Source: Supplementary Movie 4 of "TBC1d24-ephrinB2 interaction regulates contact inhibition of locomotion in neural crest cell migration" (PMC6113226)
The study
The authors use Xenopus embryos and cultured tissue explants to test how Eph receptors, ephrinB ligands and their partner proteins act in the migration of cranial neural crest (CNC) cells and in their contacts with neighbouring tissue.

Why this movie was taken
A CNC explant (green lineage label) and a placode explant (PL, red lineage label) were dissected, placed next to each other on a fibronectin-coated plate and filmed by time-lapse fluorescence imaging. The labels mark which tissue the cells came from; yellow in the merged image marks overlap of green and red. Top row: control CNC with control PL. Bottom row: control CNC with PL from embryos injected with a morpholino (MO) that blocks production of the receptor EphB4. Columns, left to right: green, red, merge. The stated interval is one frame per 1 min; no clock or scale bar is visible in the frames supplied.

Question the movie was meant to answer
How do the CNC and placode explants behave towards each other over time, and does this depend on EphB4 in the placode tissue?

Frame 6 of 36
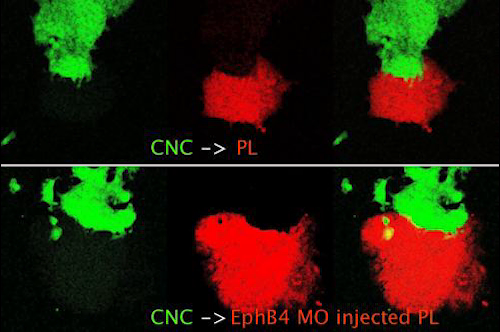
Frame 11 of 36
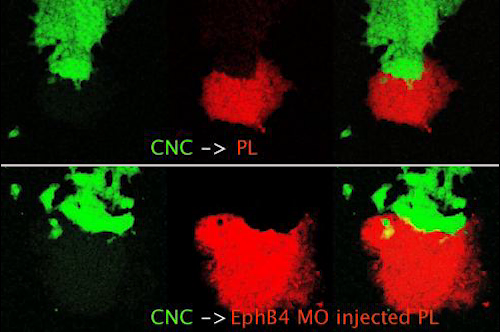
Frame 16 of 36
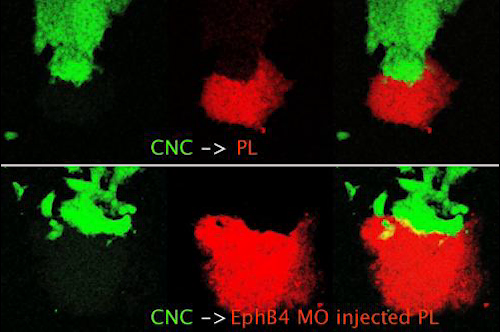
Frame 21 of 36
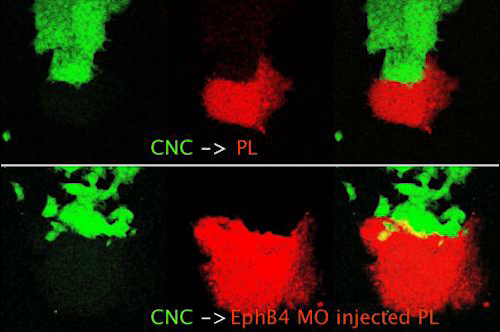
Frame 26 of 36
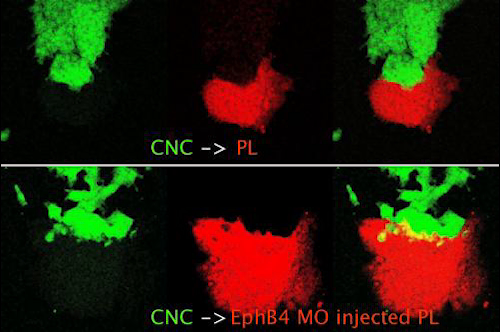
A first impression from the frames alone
Two wild-type crest fronts change their protrusions in opposite directions, depending on the placode they touch. Seen: crest against control placode starts with long separate fingers over the placode border (about frames 4-14), becomes blunt and nearly straight by frames 19-22, and later shows only short points. Crest against the EphB4-depleted placode starts broad and smooth, and by frames 24-36 carries a fringe of many short processes within the overlap band. Both crests are controls. Inference: placode EphB4 may signal through crest ephrinB to suppress protrusions after prolonged contact, so its loss would change crest behaviour non-autonomously. Different starting geometry could also explain it. The notes describe each front but not the opposite trends.

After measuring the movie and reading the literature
Crest fingers fade; opposite trend not established
In one control pair the neural crest's fingers over the placode shorten and are swallowed by the advancing tissue, and in one EphB4-depleted pair the crest overlaps the placode more deeply and its edge looks ragged late on; with one pair each, a fringe that measures weakly and unequal starting shapes, opposite protrusion behaviour caused by EphB4 is not established.

The tests that would decide this claim cannot be run here: more pairs, an EphB4 rescue, crest with signalling-dead ephrinB, and a Rac or Rho reporter. There is one pair per condition, and none of the three other movies opened holds another. All that follows is one pair against one pair.

In the control pair, crest fingers over the placode border are clear in frames 4-14 and largely gone by frames 19-22. Their area along the front falls in six of six measurement settings, and falls at the contact but not at that explant's free edge. Yet the fingers do not simply collapse. The longest tip withdraws by only 2-4 pixels while the front behind advances and takes it in. The front then points again, leading by 7-10 pixels in most of frames 24-35. Bluntness is a passing phase.

In the EphB4-depleted pair the reader's trend holds only weakly. A thin finger is present early and leads the front by 10-12 pixels until about frame 23, as long as any control finger. The late ragged edge is visible by eye, but its measured growth appears at middle and high thresholds and not at the lowest. Most of it comes from one short zone where that same finger is being overtaken; new processes elsewhere are few. Nor does the fringe simply follow invasion, because one zone with deep overlap has almost no processes.

What does differ firmly between the two pairs is overlap. Across nine threshold settings the depleted pair always ends with deeper overlap and always gains more than the control, although the fold change depends on the setting, and part of its front, at the right, hardly overlaps at all. This is the result the authors describe in their text and plot in Fig 6g, about 12% against 65% after 12 hours. Cause is theirs to claim, not shown by this pair.

My reading is that both fronts show ordinary edge remodelling, in which fingers reach out, slow and are overtaken, laid over the known overlap difference. Unequal width and starting shape may account for much of the rest. A specific suppression of crest processes by placode EphB4 is not excluded, since the control loss is contact-biased, but little supports it.

The nearest paper I opened reports that zebrafish forerunner cells withdraw processes on touching neighbours, apparently more slowly in ephb4b mutants. What is left as new is a description of one control front and one weak fringe, with no mechanism.

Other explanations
1) Starting geometry, contact stage and out-of-phase finger cycling as the whole cause of the protrusion trends. FOR: control front about 45 px wide and already fingered, MO about 75 px, brighter, joined by loose cells and fragmenting behind; control points again after f22; only one main finger drives each trend. AGAINST: does not explain the overlap difference. About 22%. 
2) Placode EphB4 through crest ephrinB specifically suppresses crest processes. FOR: contact-biased loss in the control; the paper's EphB4/ephrinB2 repulsion. AGAINST: long early finger against the MO placode; late rise mostly from that finger; no rescue, no signalling-dead ephrinB, no Rac/Rho reporter, n=1. About 8%. 
3) Display or threshold effect creates the fringe. FOR: no rise at threshold 60, saturation. AGAINST: visible by eye. About 10% as the sole cause of the fringe trend.

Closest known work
Nearest: PMC4958335 (opened): zebrafish dorsal forerunner cells extend processes that retract on touching neighbours; round-trip time appears longer in ephb4b mutants and cells escape. Same ligand-receptor pair and idea; differs in tissue, and Ephb4b is in the protruding cells. 
PMC6113226 (opened; source): same experiment, overlap reported, processes not scored. 
PMC6589087 (opened): EphB2 knockdown delays leading-edge retraction of fibrosarcoma cells on epithelial contact; knockdown is in the responding cell. 
PMC6546932 (opened): ephrinB1 reverse signalling helps keep ephrin cells out of EphB2 clusters; cultured lines. 
PMC5550979 (opened): EphB2/ephrinB1 contact gives collapse in 84% of EphB2-cell collisions. 
PMC7012813 (opened): model citing Theveneau 2013; crest-placode contact lowers Rac1 and local protrusions through N-cadherin; no Eph. 
PMC2913244 (opened; only the abstract passage read): N-cadherin contact inhibits protrusion and Rac1 between crest cells, promoting them at the free edge. 
LEFT AS NEW: only a description of finger loss and re-pointing in one control pair and a weak fringe in one MO pair; no mechanism.

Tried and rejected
Column-profile roughness and peak counts: dominated by front tilt and mask joins. First process detector: caught loose cells left of the MO front; narrowed in a check. Free-edge control in the MO pair: spoiled by detached cells and fragmentation, so there is no valid free-edge test for MO. Rejected: 'MO front stays smooth early'; 'control fingers fully retract' (tip withdraws 2-4 px); 'fringe simply follows overlap depth' (x=90-100); my earlier single fold values for overlap, 2.6 against 1.4, replaced by the nine-setting range. Not runnable: replicates, rescue, signalling-dead ephrinB, Rac/RhoA reporter.

